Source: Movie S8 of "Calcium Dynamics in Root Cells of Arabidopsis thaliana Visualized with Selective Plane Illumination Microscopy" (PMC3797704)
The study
The authors build a light-sheet (SPIM) microscope that records two emission channels at once, and use it to image calcium in roots of living, vertically held Arabidopsis seedlings (12-14 days old) given chemical stimuli.

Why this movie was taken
It is the 3D time-lapse test of the method in nuclei. The seedling expresses the calcium sensor Cameleon YC3.6 targeted to nuclei, so the spots are nuclei. Colour shows the FRET ratio (cpVenus/CFP), which is higher when calcium is higher; no colour key is printed, but warmer colours presumably mean a higher ratio. The primary root tip is treated with 0.1 mM external ATP added to the bath; the moment of addition is not marked. Single panel: a tilted 3D reconstruction in a wire box with x, y, z axes. For such experiments, typically 10 planes, 5-10 µm apart, were taken every 5-8 s. Playback is 20 times real time. No clock or scale bar; root diameter is about 100 µm.

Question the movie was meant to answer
Does nuclear calcium change across the root tip volume after external ATP, and if so where, when and for how long?

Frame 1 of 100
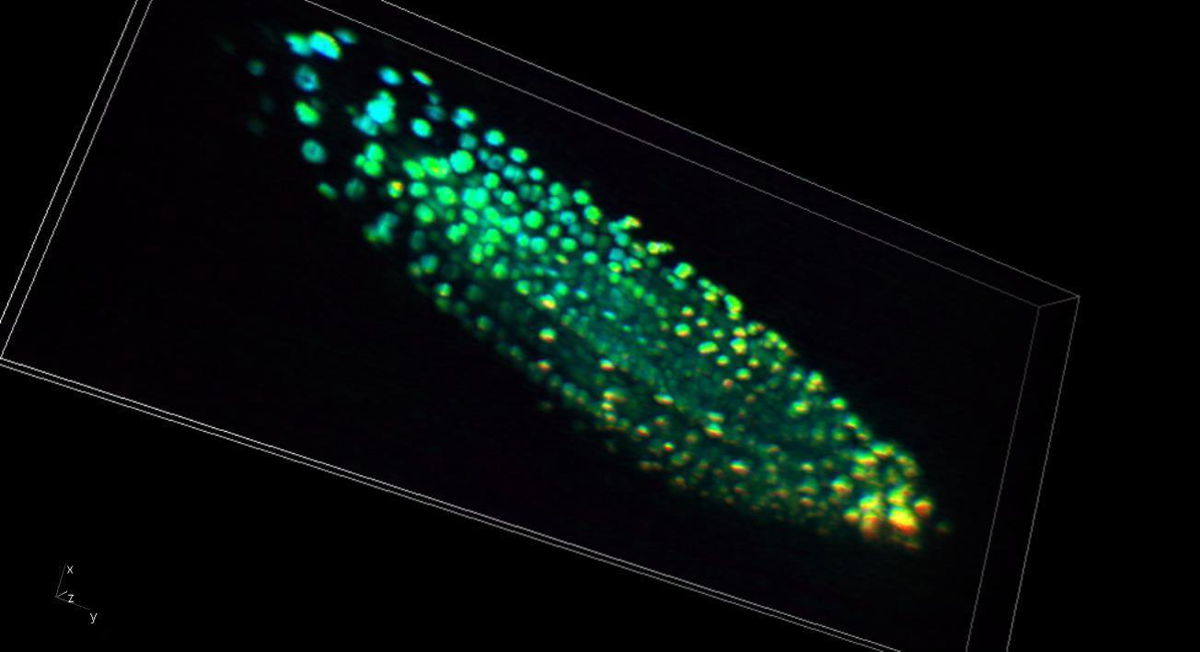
This is the living tip of an Arabidopsis primary root, with calcium reported from its nuclei. At the tapered end, the root cap covers a meristem packed with small nuclei. Shootward, nuclei are larger and more widely spaced, as expected where cells leave division, expand and often endoreduplicate.

In each nucleus, calcium binding folds Cameleon so that CFP passes more energy to cpVenus, raising the ratio. Resting plant cells keep free calcium near 100 nM by pumping it into the wall, vacuole and ER. From other work, extracellular ATP acts as a damage signal: the receptor kinase DORN1/P2K1 senses it and calcium enters the cytosol. Nuclear calcium may then rise by diffusion through nuclear pores, release from the nuclear envelope, or both. The experiment asks which nuclei respond, in what order, and how quickly they recover.

The root is probably at rest, though ATP addition is unmarked and one frame cannot establish a baseline. Most shootward and inner nuclei show a low ratio, while the cap and some surface nuclei read higher. That may reflect real calcium differences, but many nuclei are high on one side only, suggesting imperfect channel alignment, so changes over time within a region will be more trustworthy.

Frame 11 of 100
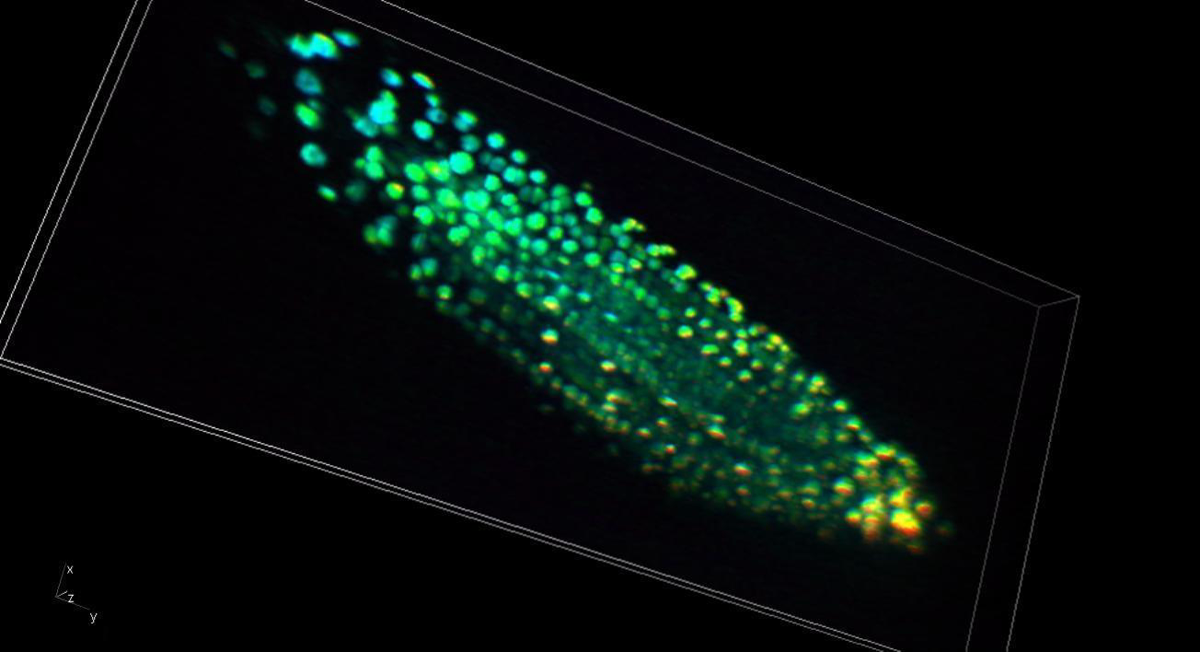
The root tip holds its nuclear calcium steady through this interval, so the first frame now looks like a real baseline. No region shows a sustained ratio rise: nuclei in the meristem and those shootward stay low, while the cap stays higher. Single nuclei also keep their own values, with no clear spikes or travelling wave. The movie repeats each volume in two or three successive frames, so at 5-8 s per volume this covers only about 25-40 s, still long enough to have caught a synchronous rise.

Such stability fits calcium pumps and exchangers balancing a small leak, with nuclear calcium settled near that of the cytosol. ATP has probably not yet reached the root, since in other work the root apex reaches its maximal cytosolic response within about 10 s of ATP (PMC10286661).

The one-sided high ratios also persist in the same nuclei, which supports channel misalignment over a changing calcium gradient. The whole root shifts very slightly, which could be growth or drift.

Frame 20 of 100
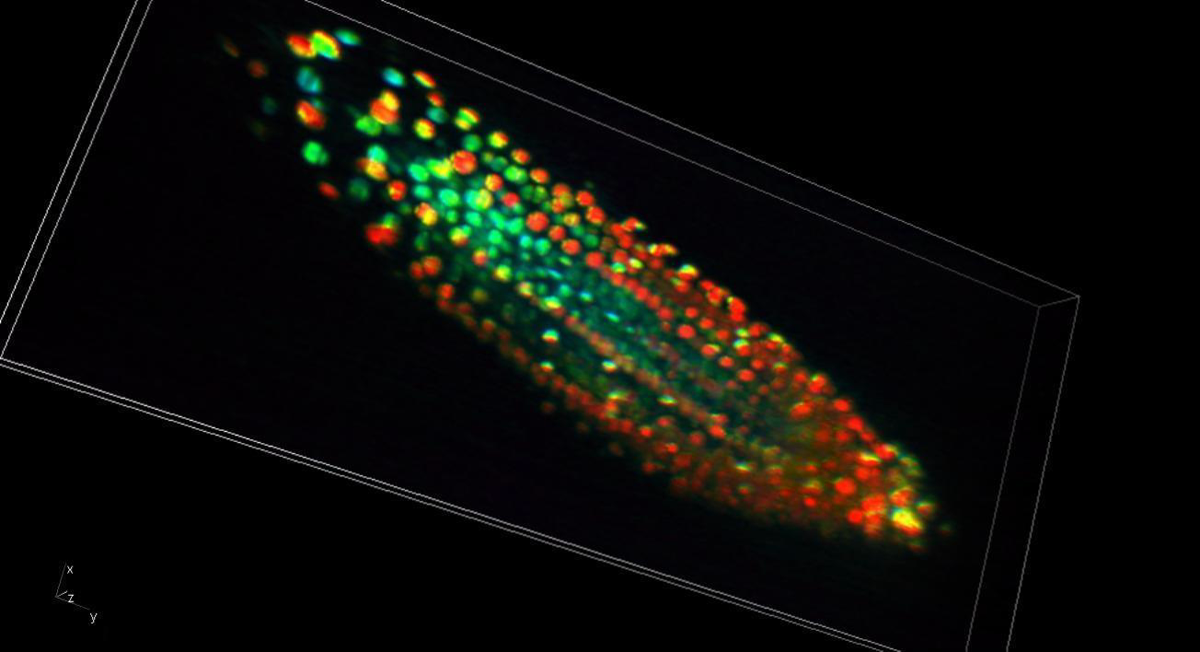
The root tip now mounts its calcium response, almost certainly to ATP reaching its surface. Nuclei keep their resting ratio for most of the interval, then rise abruptly within its last two volumes, about 10-16 s at 5-8 s per volume. The rise starts in outer nuclei of the meristem near the cap, most of which are up one volume before most shootward ones, then covers nearly the whole surface. Many outer nuclei now read high across their whole face, so this is a real calcium increase rather than misalignment.

Inner nuclei along the root axis still lag, especially shootward, although some deeper files beside them have begun to rise. ATP probably meets surface receptors first, then diffuses inward through the walls while ectoenzymes may degrade it; cell-to-cell calcium signalling or fewer receptors inside could also produce this delay. The tip-to-shoot order, separated by only one volume, may reflect sensitivity or simply where ATP arrived first; in other root studies too, the apex responds to ATP before regions farther shootward (PMC6943698). Shootward surface nuclei respond unevenly. Several nuclei at the very apex of the cap lag behind those just shootward of them, perhaps because cap mucilage slows ATP or signalling there is slower.

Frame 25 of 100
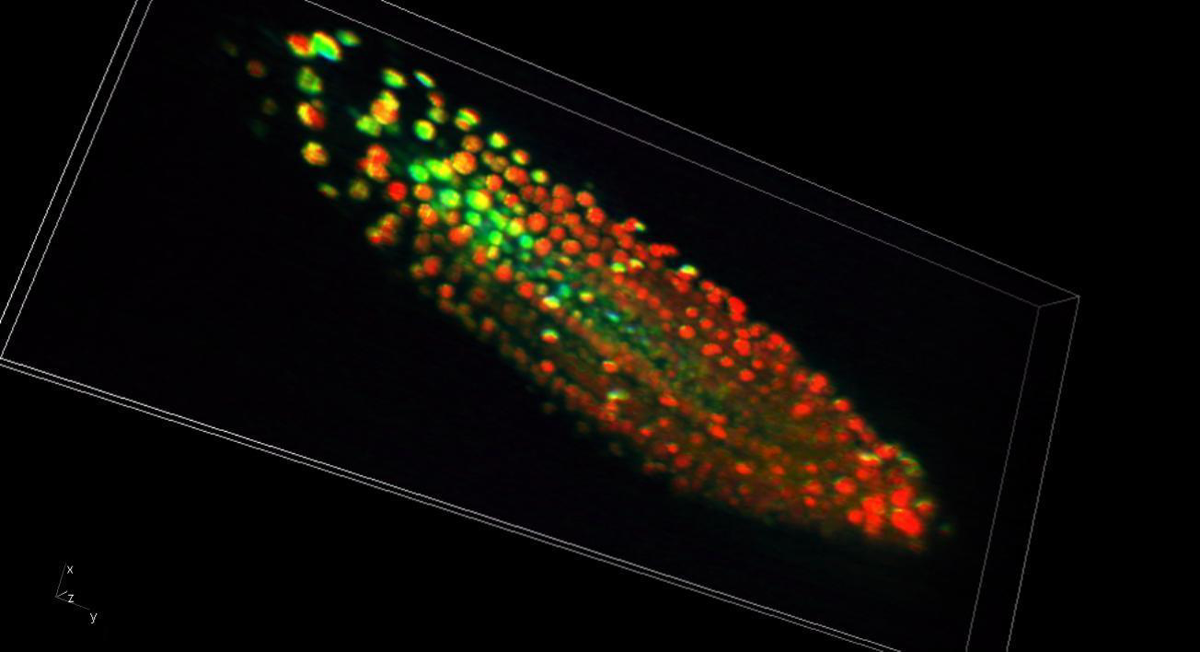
The calcium response now reaches deep into the root, leaving only a narrow core of low-ratio nuclei along the axis, most clearly at the shootward end of the meristem. Outer meristem nuclei stay high while deeper ones rise progressively over two volumes, about 10-16 s at 5-8 s per volume. ATP diffusing some 50 µm through walls, which in young tissue are not yet sealed by Casparian strips, could probably cover the distance in tens of seconds, but a cell-to-cell relay would also fit. Scattered light from outer nuclei may exaggerate the inner rise.

Shootward, several low nuclei climb to intermediate ratios, while a few early responders at the surface slip back. This could be the first sign of calcium pumps and exchangers overtaking entry, though most of the root shows no recovery.

Most nuclei of the cap apex now read clearly high, one to two volumes after the meristem flanks, while a few at its outermost edge still lag. The cap therefore responds fully but late in part.

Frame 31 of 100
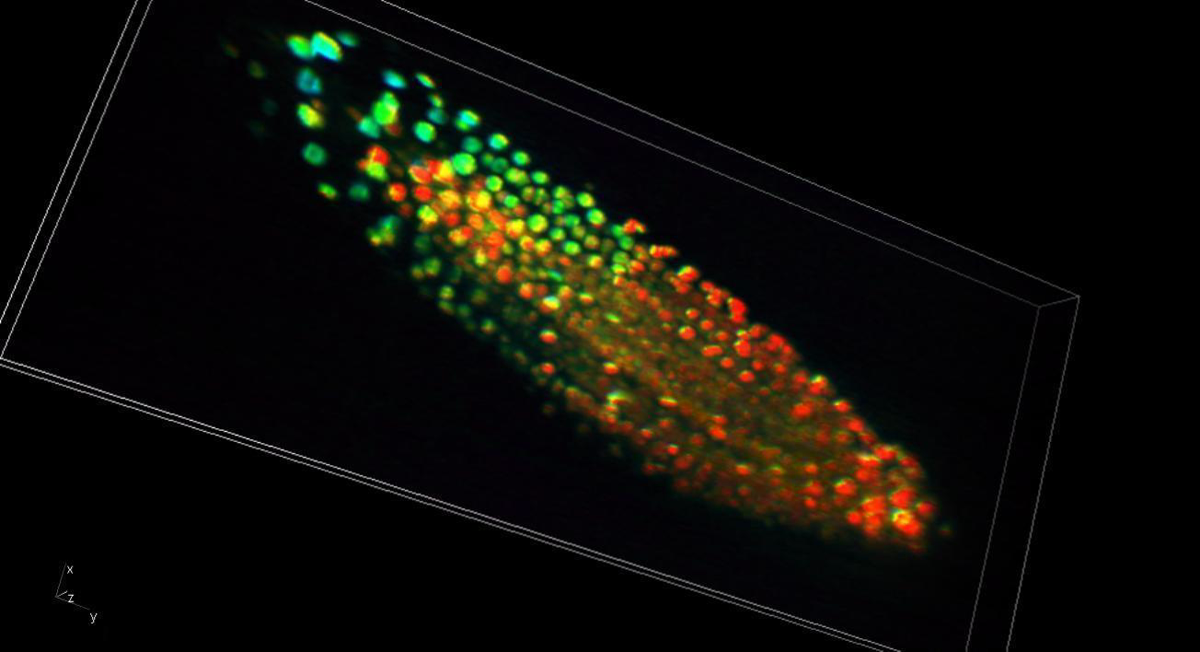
The root's outer cells are now clearing calcium at the shootward end while the deep cells there are still loading it. Surface nuclei on both flanks fall from high ratios within three volumes, about 15-24 s at 5-8 s per volume; the most shootward come close to rest and those nearer the meristem reach intermediate values, so the recovery front moves tipward. Over the same interval, the low-ratio core beside them climbs to high values. Scattered light from outer nuclei therefore cannot explain this inner rise, because inner nuclei increase in ratio as their neighbours drop.

Recovery does not follow the order of onset: nuclei near the cap rose first, yet most of the meristem and cap remain high. Calcium signal duration thus depends on position. Shootward cells probably have more pump and vacuolar storage capacity, or their entry channels and receptors desensitise sooner; small meristematic cells have little vacuole. Uneven ATP exposure or breakdown could also contribute.

The cap does not behave as one block. Its brightest apical nuclei rose late but already begin to fall, while cells around them stay high.

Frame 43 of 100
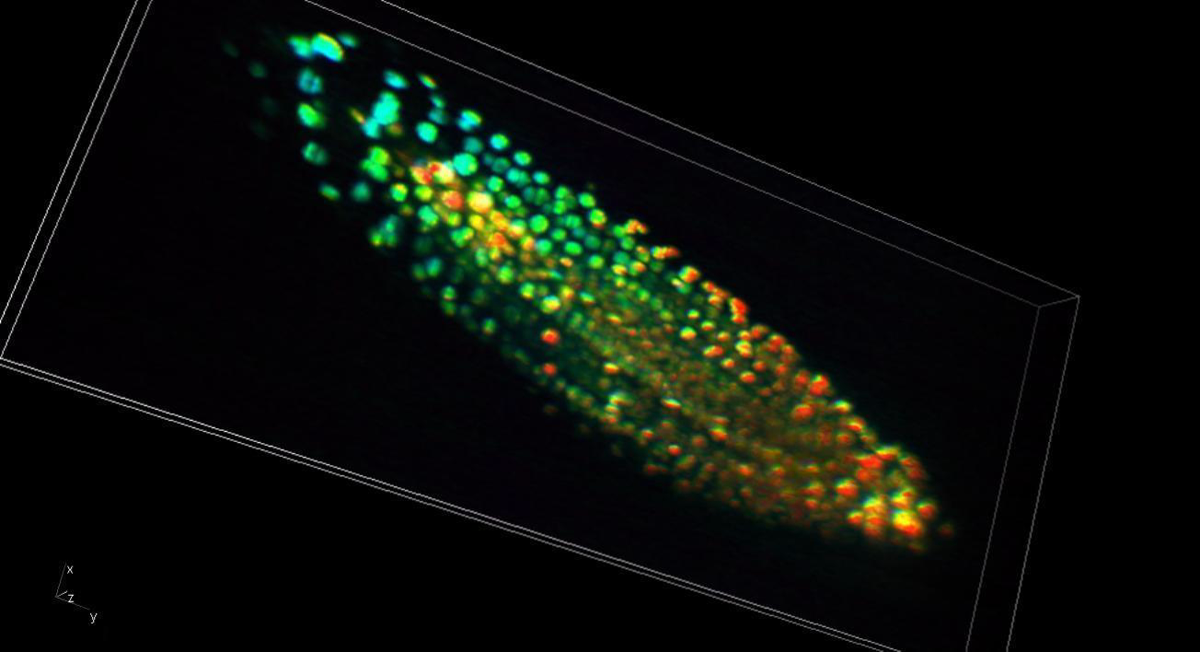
The root is now in general recovery, with calcium removal outpacing entry in nearly every region. The deep shootward nuclei peak early in the interval, then begin to fall: some are intermediate by its end, while others, especially along the axis, are still clearly high. They therefore run a transient like their outer neighbours, only later, as expected if the stimulus reached them late.

The recovery front keeps moving tipward through the meristem, where nuclei slide from high toward intermediate over about 25-40 s at 5-8 s per volume. That is slower than the onset, and fits pumps and exchangers working against a shrinking calcium influx. ATP may still be present, so receptor desensitisation or local breakdown by ectoenzymes probably helps. Regional timing argues against bleaching as the main cause.

The outer meristem near the cap and much of the cap remain highest. Within the cap, however, the brightest apical nuclei are already back near their own high starting ratio, so they ran a brief transient that does not fit a simple tipward front. A few nuclei stay high beside recovered neighbours, and one outer meristem nucleus turns fully high again near the end after a partial fall, suggesting that each cell partly sets its own calcium entry and clearance.

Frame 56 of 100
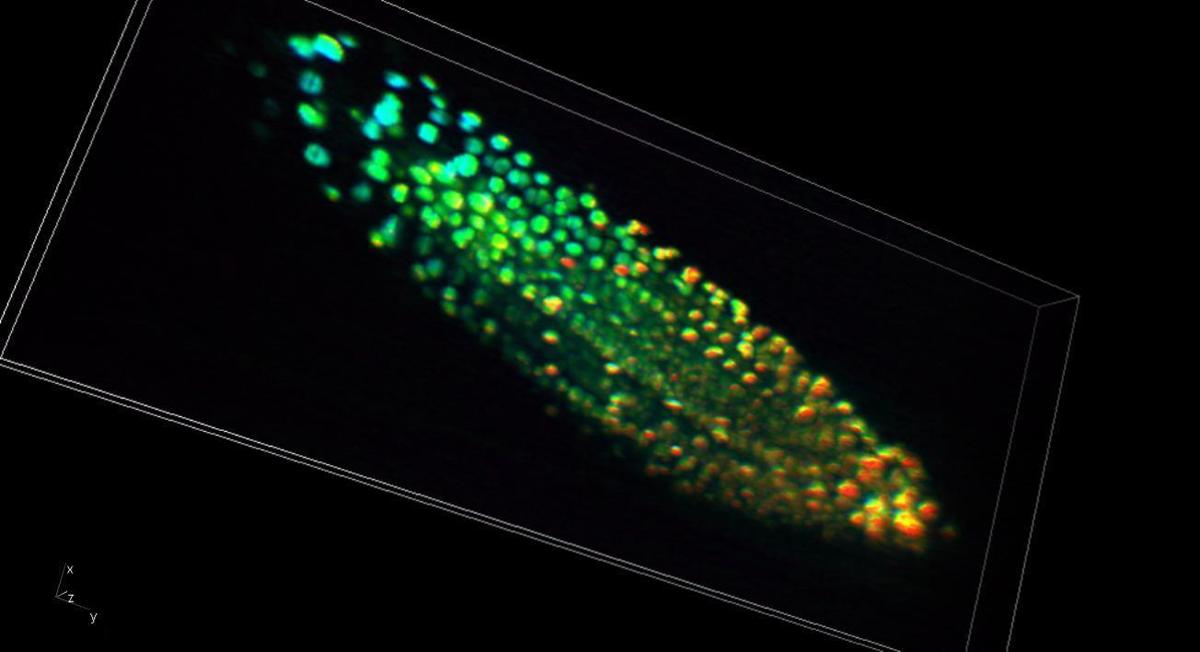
The deep shootward cells now finish most of their delayed transient. Their nuclei, several of them still clearly high at the start, drop to intermediate and then low-intermediate ratios, most steeply in the first 10-30 s at 5-8 s per volume, then more slowly. Slowing decay is expected as pumps and exchangers approach resting calcium.

The meristem's interior recovers too, with the front still moving tipward, while the cap and many outer nuclei behind it stay higher. Those regions also read higher at rest, so part of this is their baseline, but most still stand above their own starting ratio.

A few cells act independently. Among recovered neighbours, one nucleus turns fully high early and stays so for several volumes, and another beside it becomes high near the end. On the opposite flank, one outer meristem nucleus starts high, falls, is high again for a single volume about 10-16 s later, and falls again. Its whole face switches without movement while the nucleus beside it does not, so this is probably a repeated calcium spike, although the sampling is too coarse to give its true duration. Such isolated behaviour suggests cell-autonomous release or entry, since a new ATP wave should recruit neighbours. Unsynchronised nuclear calcium oscillations after ATP are known from other work (PMC6943698).

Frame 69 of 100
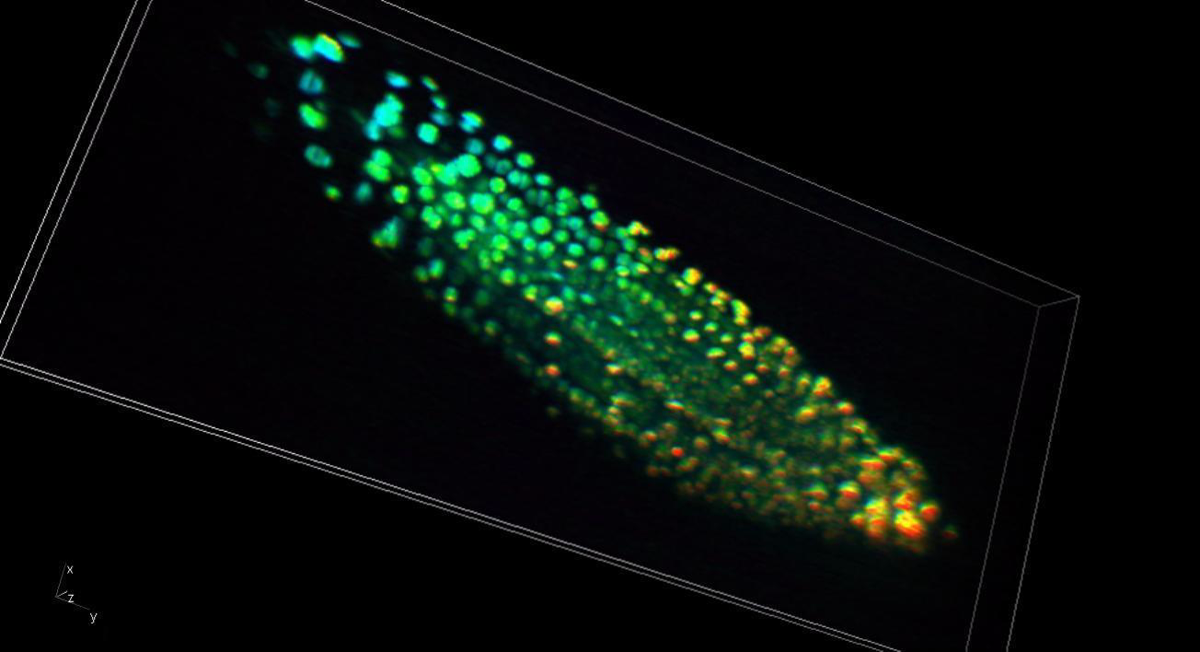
The root is in the slow tail of recovery, with pumps and exchangers clearing the last excess calcium. Deep shootward nuclei slide gradually from low-intermediate to nearly their starting ratios over about 30-48 s at 5-8 s per volume; they still read above the most shootward nuclei, as they did at rest. The meristem's interior also declines, extending the low-ratio zone tipward. The absence of a second coordinated rise suggests that any remaining ATP no longer drives strong entry, through receptor desensitisation or ATP breakdown.

The cap apex hardly changes. Its brightest nuclei are near their high starting ratio, but many cap nuclei and the outer nuclei just behind it remain raised, the latter falling modestly.

The two isolated high nuclei both recover, so theirs were transient, cell-specific events: one drops within a single volume, about 5-8 s, while the other dips, partly rebounds, then fades. On the opposite flank, the nucleus that had already spiked turns fully high once more for a single volume and falls by the next, with no change in its neighbour; this recurrence makes noise unlikely and repeated spiking probable. Clearance can therefore be fast in single cells, so the slow regional decline probably reflects lingering calcium influx more than limited pump capacity.

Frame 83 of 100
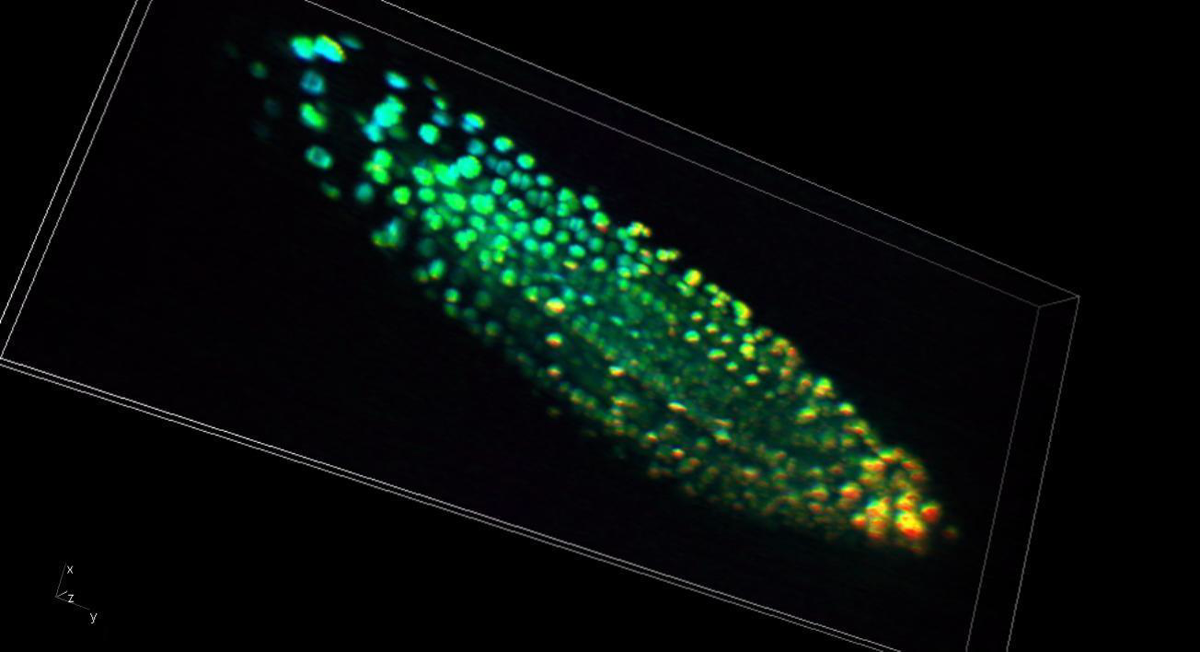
The root is approaching rest, with calcium removal only slightly ahead of entry. Deep shootward nuclei drift a little lower over about 30-48 s at 5-8 s per volume and now match their starting ratio; they still read above the nuclei farther shootward, but did so before the stimulus. Outer meristem nuclei behind the cap decline more visibly, but gradually. This fits pumps and exchangers nearing balance with a small remaining influx on the tip side. Photobleaching of cpVenus could add to such a slow fall, although the nearly unchanged cap apex argues against a uniform effect.

The map increasingly resembles the pre-stimulus one, low shootward and high in the cap, so much of the cap's high ratio is its baseline. Yet many cap nuclei, and the outer nuclei behind them, still read above where they began, so some prolonged signalling there remains likely. One strongly high nucleus on the flank near the cap drops early, over about 10-16 s, while its neighbours barely change, again suggesting local control of clearance. No new coordinated rise appears; whether desensitised receptors or ATP breakdown ended the response would need a second ATP dose to test.

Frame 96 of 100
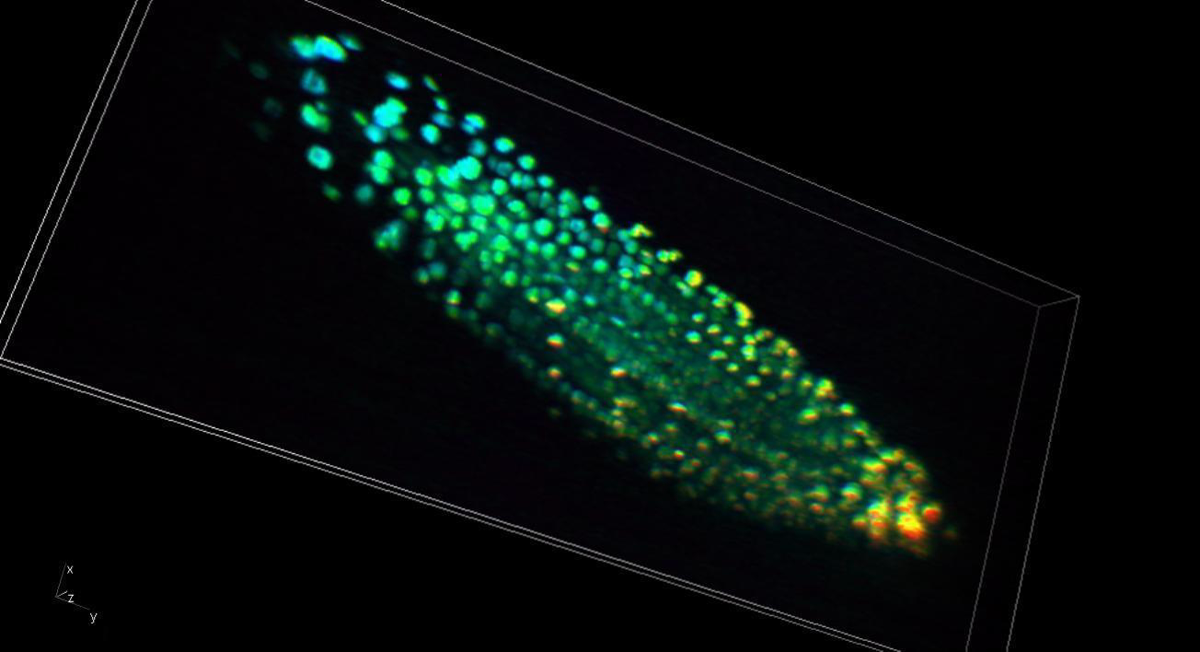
The root is now close to rest, with calcium removal and entry nearly balanced. Over about 30-48 s at 5-8 s per volume, the shootward nuclei drop only slightly, to or just below their starting ratio, and outer nuclei along the meristem fall further toward theirs. Deep shootward nuclei also match their own resting values, so no residual influx is evident there. The cap apex stays high, with many cap nuclei and those just behind them still somewhat above their start; a small lingering influx or slow sensor drift could explain that.

One outer meristem nucleus turns strongly high in a single volume late in the interval, then falls back over the next 10-16 s, while its neighbours do not change. This could be a brief cell-autonomous spike, but a single sighting cannot exclude noise.

Across the movie so far, one ATP exposure probably produced a single wave of nuclear calcium, rising within seconds at the surface, later in the core, and decaying over minutes, broadly from the shootward end tipward. Without a mock addition, a mechanical contribution from the treatment remains possible: in other work, adding control solution alone evokes a root touch response (PMC10286661).

